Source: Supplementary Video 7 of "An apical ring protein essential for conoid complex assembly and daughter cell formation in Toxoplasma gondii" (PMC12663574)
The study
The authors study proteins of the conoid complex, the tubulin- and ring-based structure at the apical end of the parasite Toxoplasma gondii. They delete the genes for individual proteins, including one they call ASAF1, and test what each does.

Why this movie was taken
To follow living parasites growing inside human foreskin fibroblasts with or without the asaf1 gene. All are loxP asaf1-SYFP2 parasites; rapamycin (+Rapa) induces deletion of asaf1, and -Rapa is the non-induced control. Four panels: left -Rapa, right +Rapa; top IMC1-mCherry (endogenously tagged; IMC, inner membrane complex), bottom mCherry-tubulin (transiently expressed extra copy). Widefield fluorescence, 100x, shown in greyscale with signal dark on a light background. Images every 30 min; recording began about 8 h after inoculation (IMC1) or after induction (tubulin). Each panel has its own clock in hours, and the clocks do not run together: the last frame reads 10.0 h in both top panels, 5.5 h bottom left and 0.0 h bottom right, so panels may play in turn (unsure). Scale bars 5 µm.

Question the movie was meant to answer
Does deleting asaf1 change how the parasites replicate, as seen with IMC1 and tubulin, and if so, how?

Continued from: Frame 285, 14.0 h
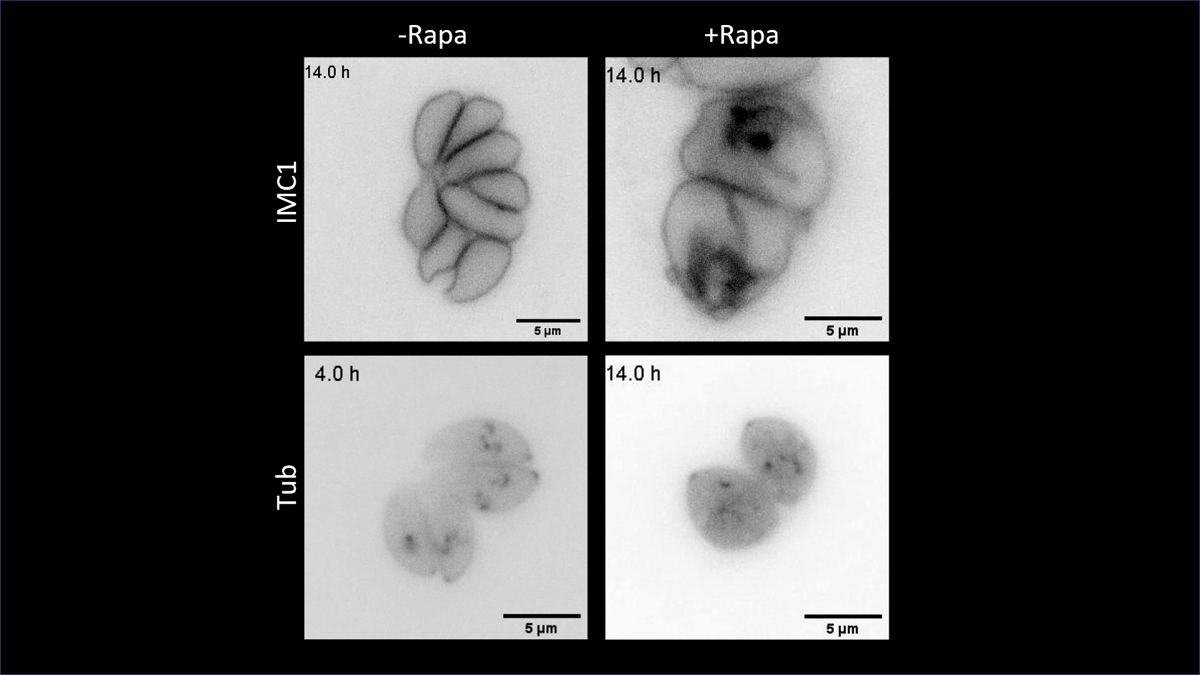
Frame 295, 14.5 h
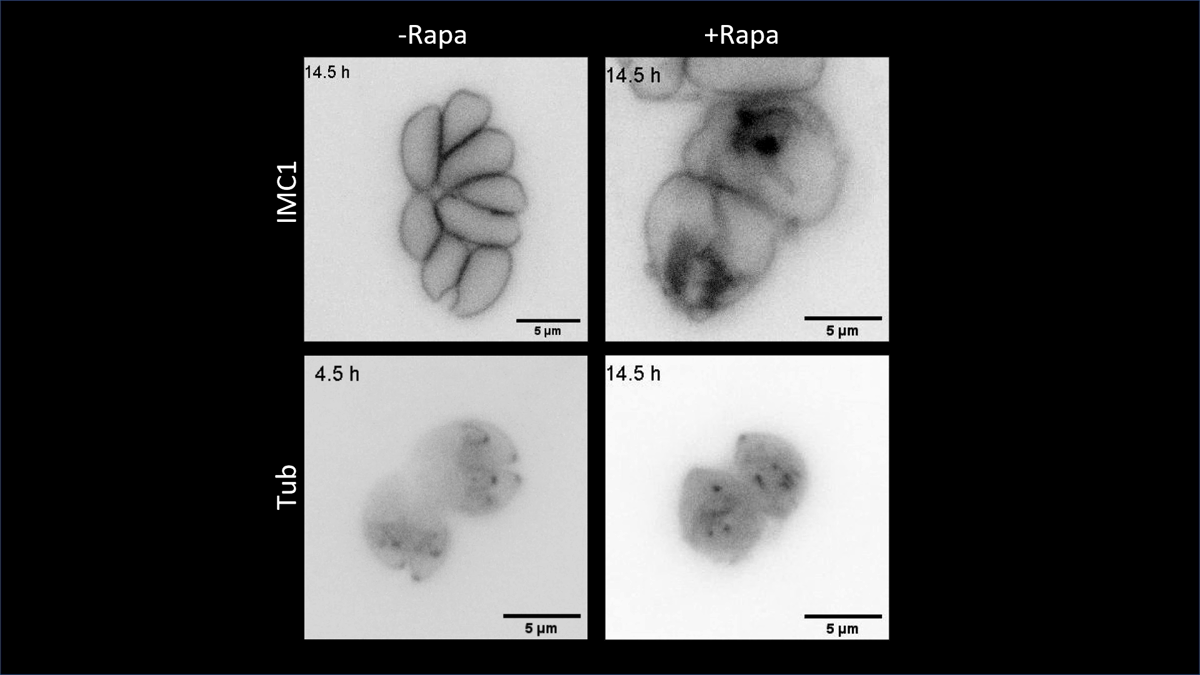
The induced parasites are still nucleating microtubules at several internal sites, so this round of daughter initiation has not collapsed. In the tubulin pair, one parasite now has a short bar, a cluster and a separate spot. The other keeps its lone focus and gains a pair of spots beside a denser curved streak of tubulin. Their number exceeds the one or two per cell seen at 3 to 4 h, supporting multiplication of spindles or daughter apical-complex precursors without division. The curved tubulin could be an early or malformed bud, but no paired domes are recognisable 1.5 h after the groups appeared.

In the induced IMC1 pair, the arch and clumps persist inside swollen cells, without elongating into daughters. The eight or so control IMC1 parasites lengthen slightly and remain bud-free, still growing between divisions. The control tubulin panel continues to replay early budding.

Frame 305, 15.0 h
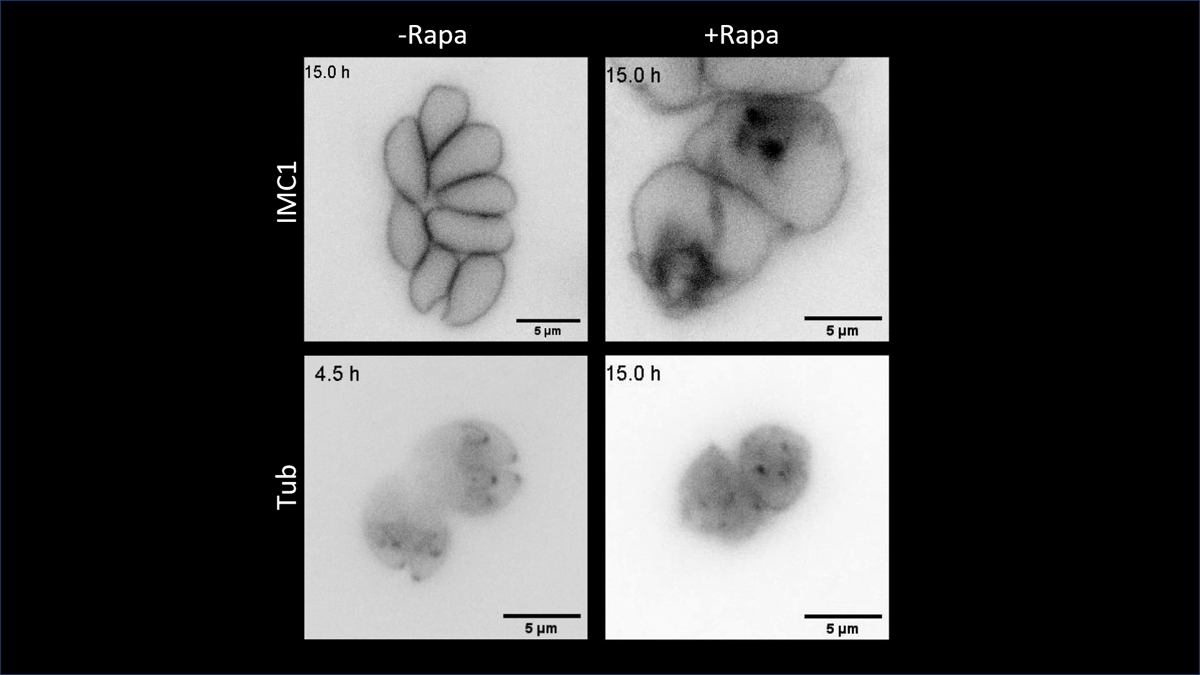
The two induced tubulin parasites now look out of step, probably because the pair has turned. One still holds two dense internal foci, with smaller spots toward its far side, but its partner's lone focus and paired spots have faded to faint spots and mottling, and the curved tubulin is gone. Some microtubule sites may be disassembling, but the partner's outline has changed and the mother conoids are also less distinct, while total tubulin is undiminished, so a change of view could explain much of the loss. Two hours after the groups appeared, no daughter domes are recognisable.

In the induced IMC1 pair, the arch now looks closer to a closed ring around a paler centre, and one internal partition is sharper. The ring could be a malformed bud seen end-on, or the same cortex slightly tilted. In the other cell, the aggregate separates into denser clumps while its curved partitions fade, still without progeny.

The control IMC1 parasites remain bud-free around their shared centre; the replaying tubulin control is unchanged.

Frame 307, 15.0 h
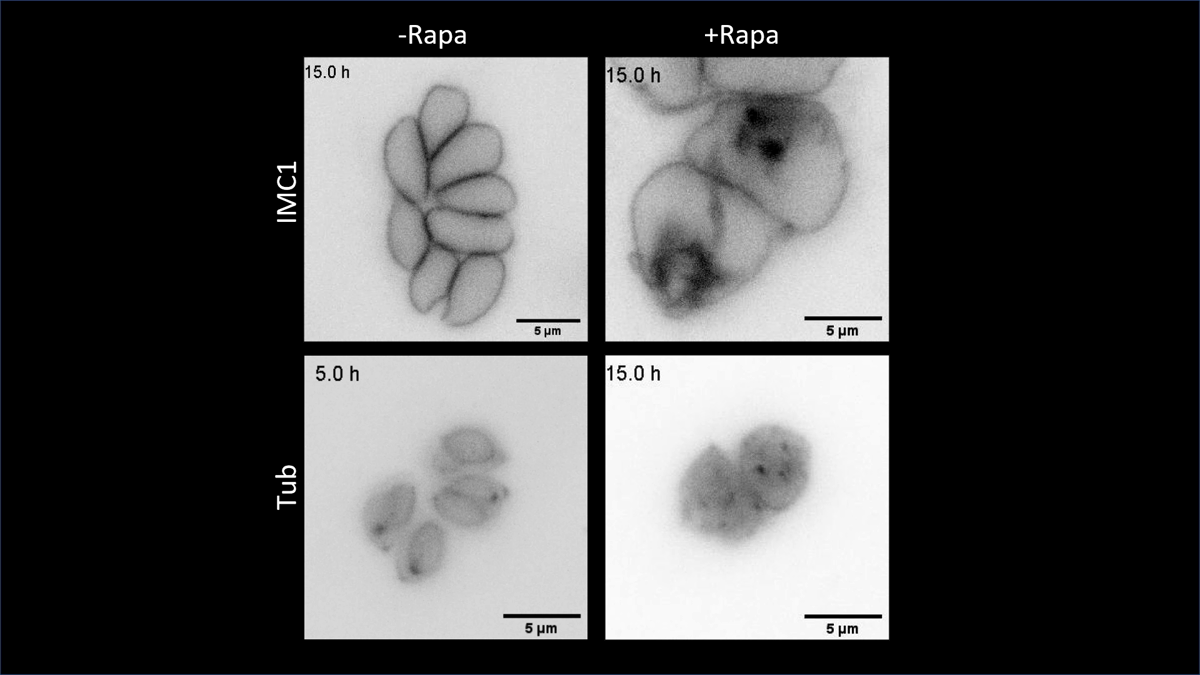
Control daughters lengthen rapidly once their tubulin caps have formed, although this is the replay of the division already described rather than a new one. Between 4.5 and 5.0 h, the short curved caps in the mothers become elongated daughters, probably as subpellicular microtubules extend backward from each new apical complex. Each daughter's dense apical spot, where visible, points toward the mother's apex, and some mothers still carry their own conoid beyond it. One mother shows two daughters sharing a lengthwise border, while their siblings elsewhere are probably out of focus. Cap and conoid thus behave as one polarised scaffold, which is the step the induced tubulin pair has not visibly achieved despite repeated foci.

The other three vacuoles remain at 15.0 h, their last recorded state so far. Their lack of change is therefore not evidence of arrest, and the fate of the induced IMC1 ring and clumps stays open.

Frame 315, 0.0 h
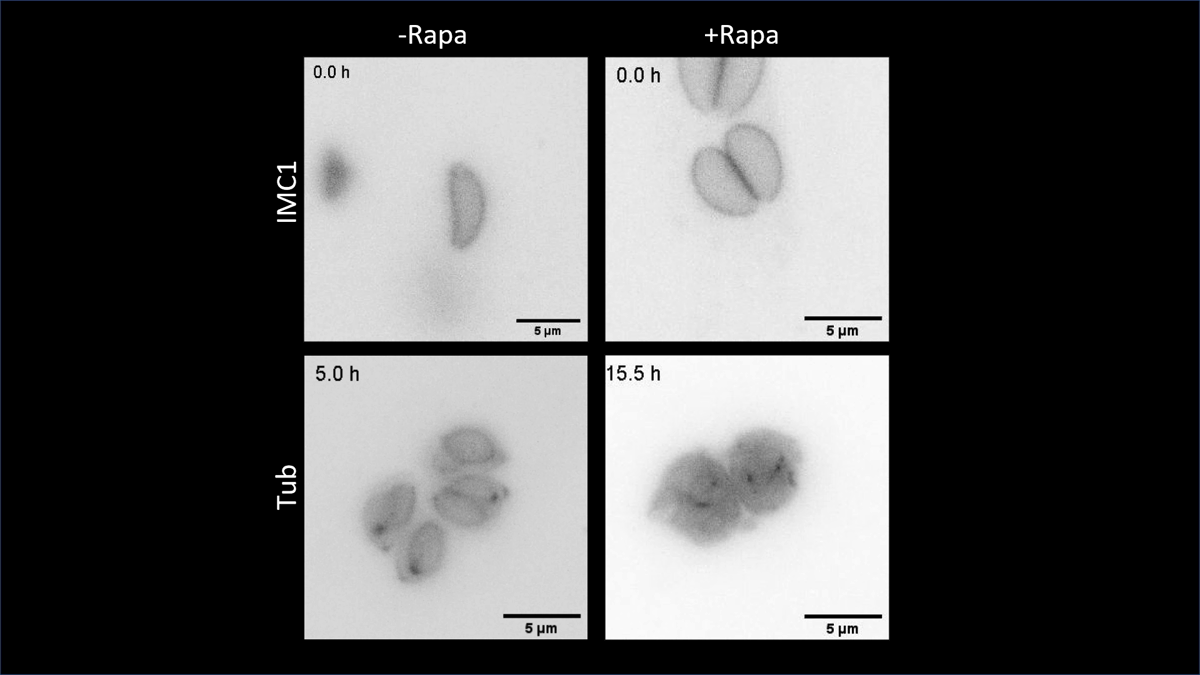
The induced tubulin parasites are still nucleating microtubules at several sites, now in both cells. At 15.5 h the partner that looked nearly empty again holds a dense spot and a short curved streak, while its sibling has several foci, some drawn out into short bars. The fading I read as possible disassembly at 15.0 h was therefore probably mostly a focus change. These bars and curves could be spindles or microtubule sheets lacking a shared scaffold, but 2.5 h after the groups appeared, no paired daughter domes are recognisable.

Both IMC1 recordings have restarted, so nothing there was lost. The return to 0.0 h shows the outcome: one control parasite became about eight, consistent with three rounds of division in 15 h. The induced pair began as smooth, bud-free ovals and remained two greatly swollen cells, so its clumps and partitions all arose during recording. Growth and cortex synthesis thus continue without division. The control tubulin panel is unchanged.

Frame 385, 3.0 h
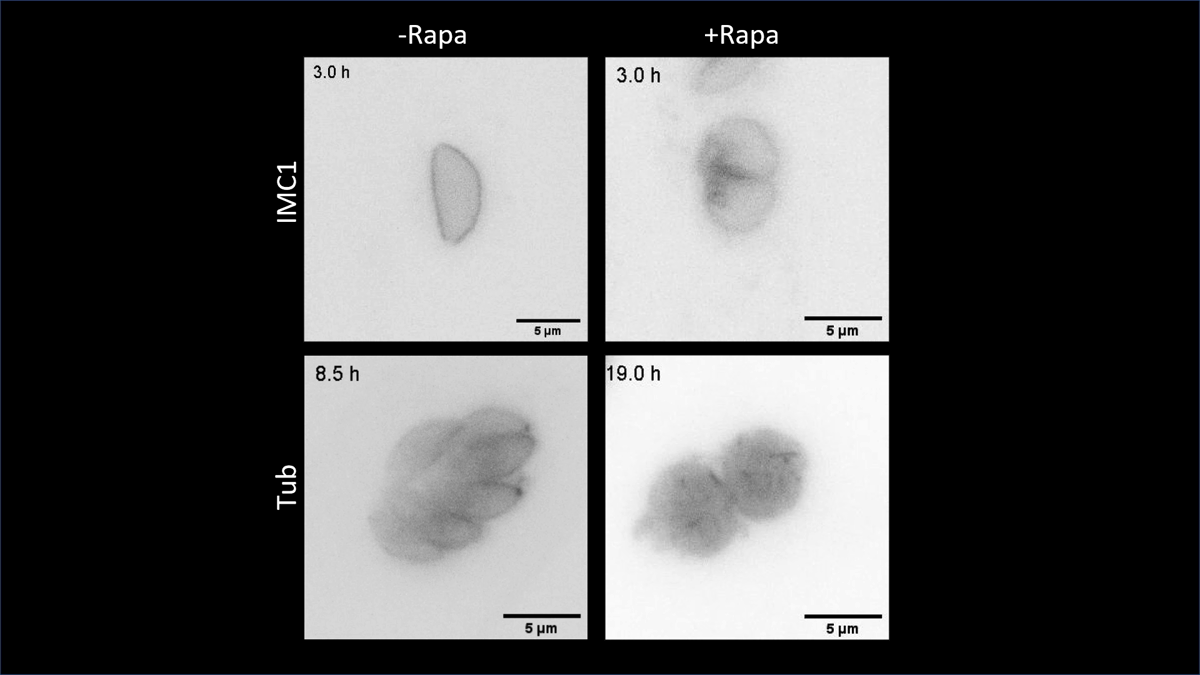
The induced tubulin parasites stop adding tubulin and keep misplaced microtubules without building daughters. Total tubulin, which doubled between 11.0 and 15.0 h, is level from 15.5 to 19.0 h. One cell keeps a single short internal bar in the same place throughout, and from about 16.5 h a second line lies near the border between the two. Its partner's foci condense to two compact spots by 17.5 h, and a line then appears near its far edge. These bars are probably loose but stable microtubule bundles left without an apical organiser, though creases in the mother cortex could look similar. In the replaying control, foci at 2.5 h lead to emerging daughters by 5.5 h. The induced pair has had about 7 h since its foci reappeared at 12.0 h, so simple delay is now unlikely.

The replayed induced IMC1 pair narrows the onset of disorder: its cortex is unclumped at 2.5 h, and both mothers carry dense clumps along one side by 3.0 h. Total IMC1 has not yet risen and the pair turns around then, so folded or rotated maternal cortex may make up part of these first clumps. The replaying controls add nothing new.

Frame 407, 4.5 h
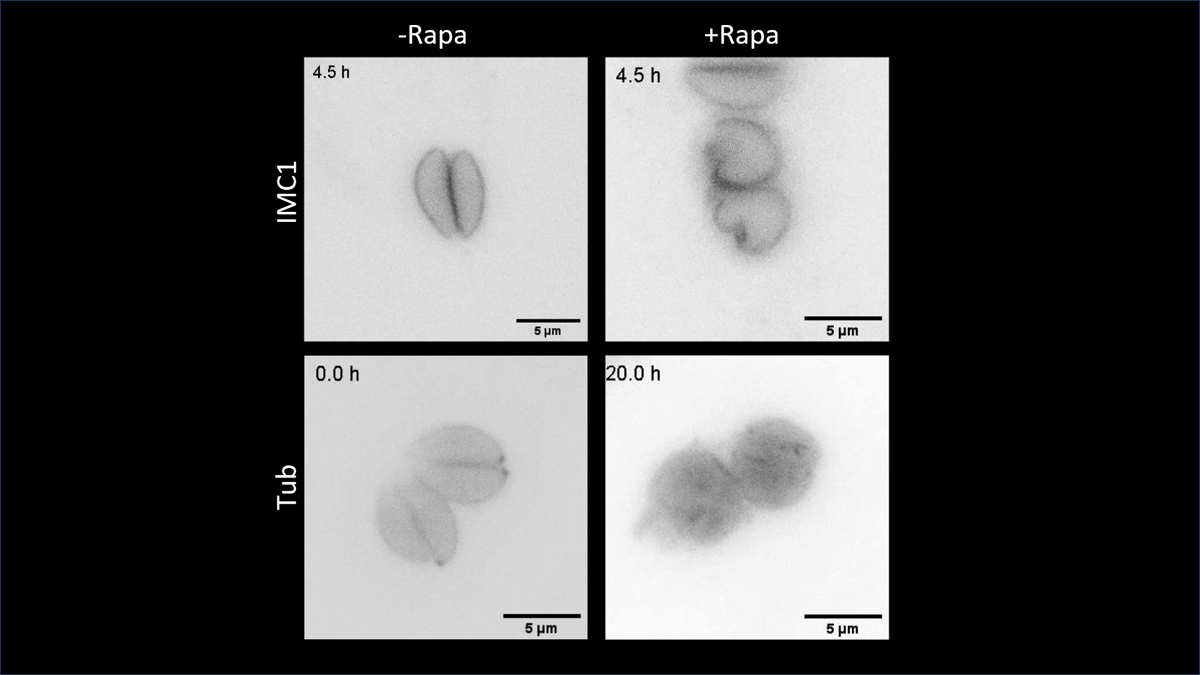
The induced tubulin parasites remain two rounded cells, so the latest round of microtubule assembly has still produced no daughters. Short bars and lines persist through 20.0 h in both, one near their shared border and a branched one near the far edge of the other cell. These polymers outlast the foci but do not gather into caps. By 20.0 h one cell is more blurred, though its internal bar can still be made out.

The replayed induced IMC1 pair shows how the cortex deforms. Clumps at 3.0 h resolve into inward-curving folds by 3.5 h, and at 4.5 h a deep indentation in one cell ends in a dense clump. Misdirected daughter cortex may be joining or pulling on the mother's, instead of forming a closed internal bud.

The replayed control goes from a bud-free outline at 3.0 h, through an interrupted cortex with a faint internal border at 3.5 h, to a pair at 4.0 h. The pair's combined area and total IMC1 match the single mother's, and each cell is about half as wide, so one parasite has divided; IMC1 then rises by about two thirds by 4.5 h. The whole of endodyogeny cannot fit in an hour, so the buds were probably already present but too faint to see, or time points are missing.

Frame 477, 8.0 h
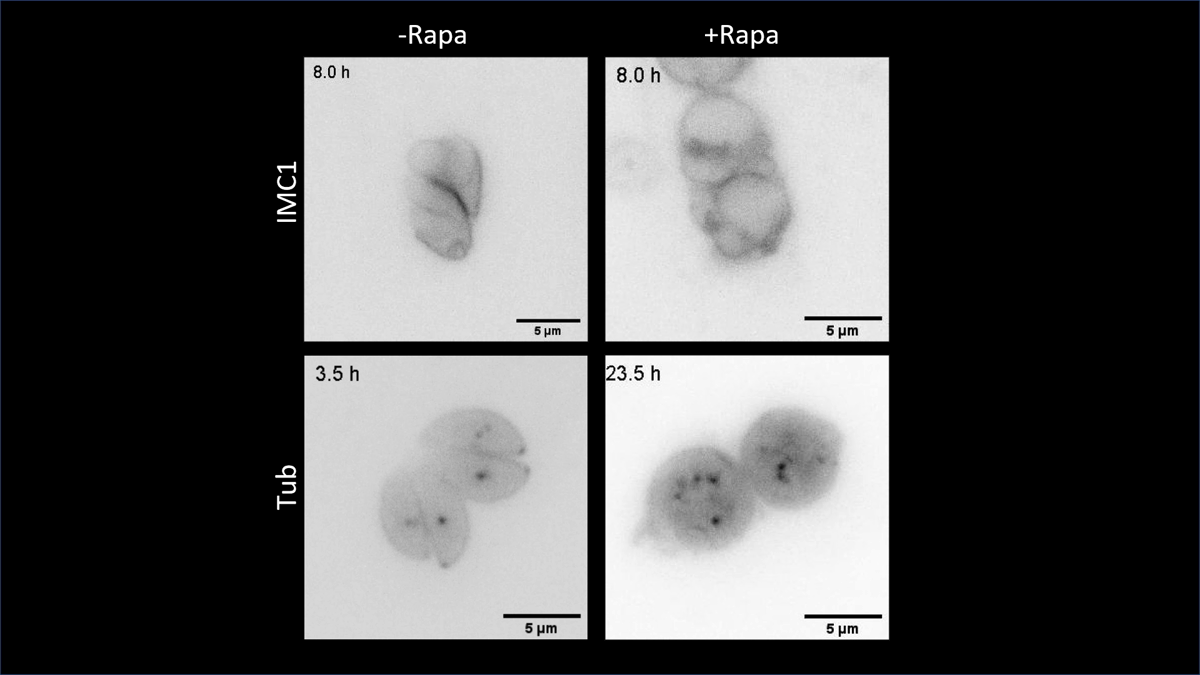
The induced tubulin parasites launch yet another round of daughter initiation, again roughly in step and from more sites than before. Loose lines and a short bar persist through 21.5 h. By 22.0 h they give way to one or two discrete foci per cell, and by 23.5 h one parasite holds about seven and its partner a dense cluster with smaller spots. The replaying control, at a comparable early step, has only one or two per mother. This supports repeated duplication of spindles or apical-complex precursors without division, the older polymers probably having disassembled first. No daughter caps are visible yet.

The replayed induced IMC1 pair also shows an episodic pattern. The indentation shallows until the cell outlines are nearly smooth at 7.0 h, then clumps and partitions fill both by 8.0 h. The earlier fold was therefore probably not a lasting fusion with the mother cortex, and cortex is likely laid down in successive budding attempts, though a tilt could exaggerate both changes. The control replays add nothing new.

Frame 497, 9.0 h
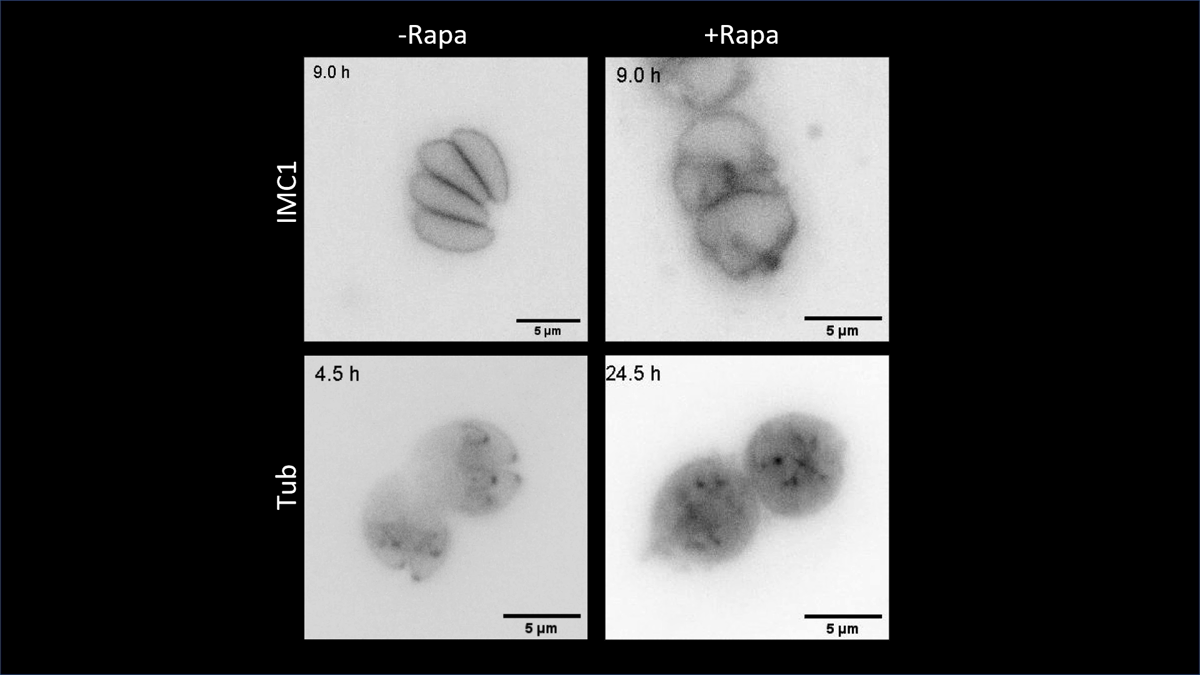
The induced tubulin parasites are turning this larger set of foci into scattered microtubules rather than daughter caps. In one, about seven foci drop to three clear ones by 24.0 h, and by 24.5 h two weaker spots remain over coarse, irregular mottling. In its partner, the cluster separates, leaving one dense focus among short lines running in several directions. Microtubules are therefore probably still polymerising, but without an apical complex to align them into one polarised sheet. Some of the missing foci may simply be out of focus.

The replayed control offers a useful comparison: over an equal hour, its one or two foci per mother multiply by 4.0 h and become small curved caps by 4.5 h. The defect thus appears to lie between nucleation and cap assembly.

In the replayed induced IMC1 pair, one dense clump at the cell edge persists while a plate gathers in the other cell, so misplaced cortex accumulates locally. The control IMC1 replay adds nothing new.

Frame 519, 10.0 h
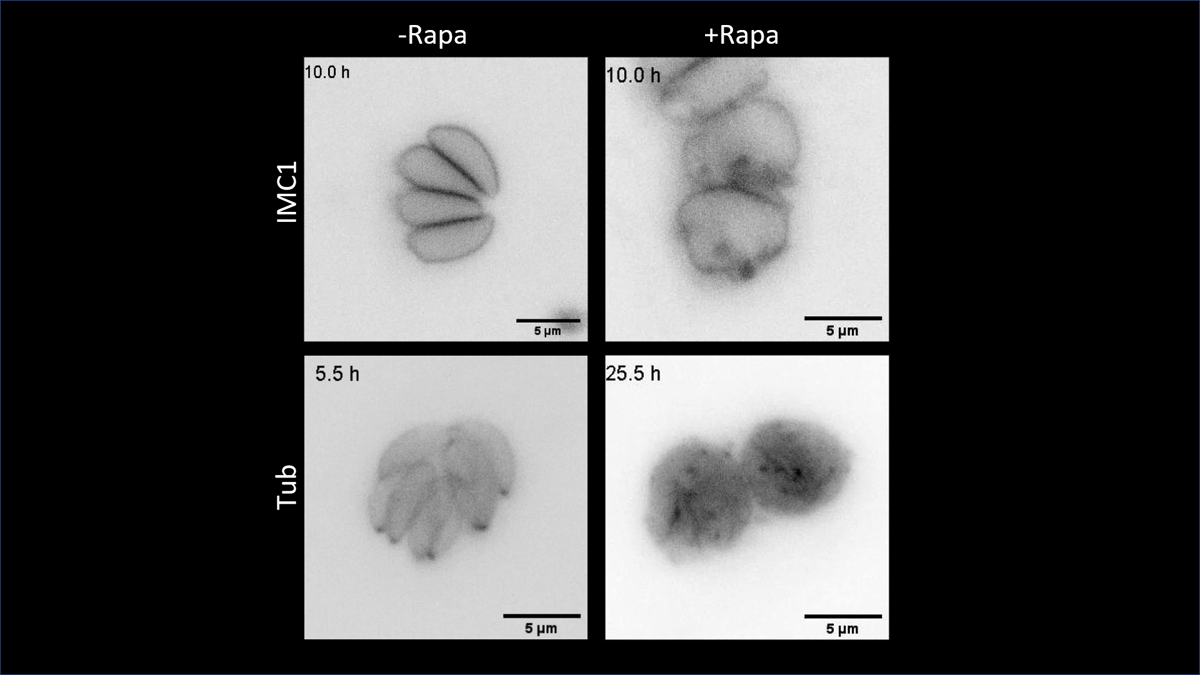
The induced tubulin parasites turn foci into longer microtubule assemblies, but still make no daughters. By 25.0 h both cells contain short lines running in different directions, the straight ones about 1.5 µm long. By 25.5 h one cell holds several streaks that partly converge, and its partner a dense patch among shorter lines. Total tubulin has risen by about 40% since the foci multiplied at 23.5 h. Polymerisation therefore probably continues; what is missing is likely the apical organisation that turns microtubules into a daughter cap. The pointed end of the streaked cell also rounds off, either through rotation or because the mother's apex is losing its shape. In the replayed control, caps become elongated daughters by 5.0 h and emerging parasites by 5.5 h.

In the replayed induced IMC1 pair, partitions and clumps persist through 9.5 h, then change together at 10.0 h as the neighbouring parasites also come into a different view. The partitions' apparent loss is thus probably movement or refocusing, not disassembly. Together, the recordings suggest that losing ASAF1 spares repeated initiation and cortex synthesis but blocks assembly of ordered daughters.

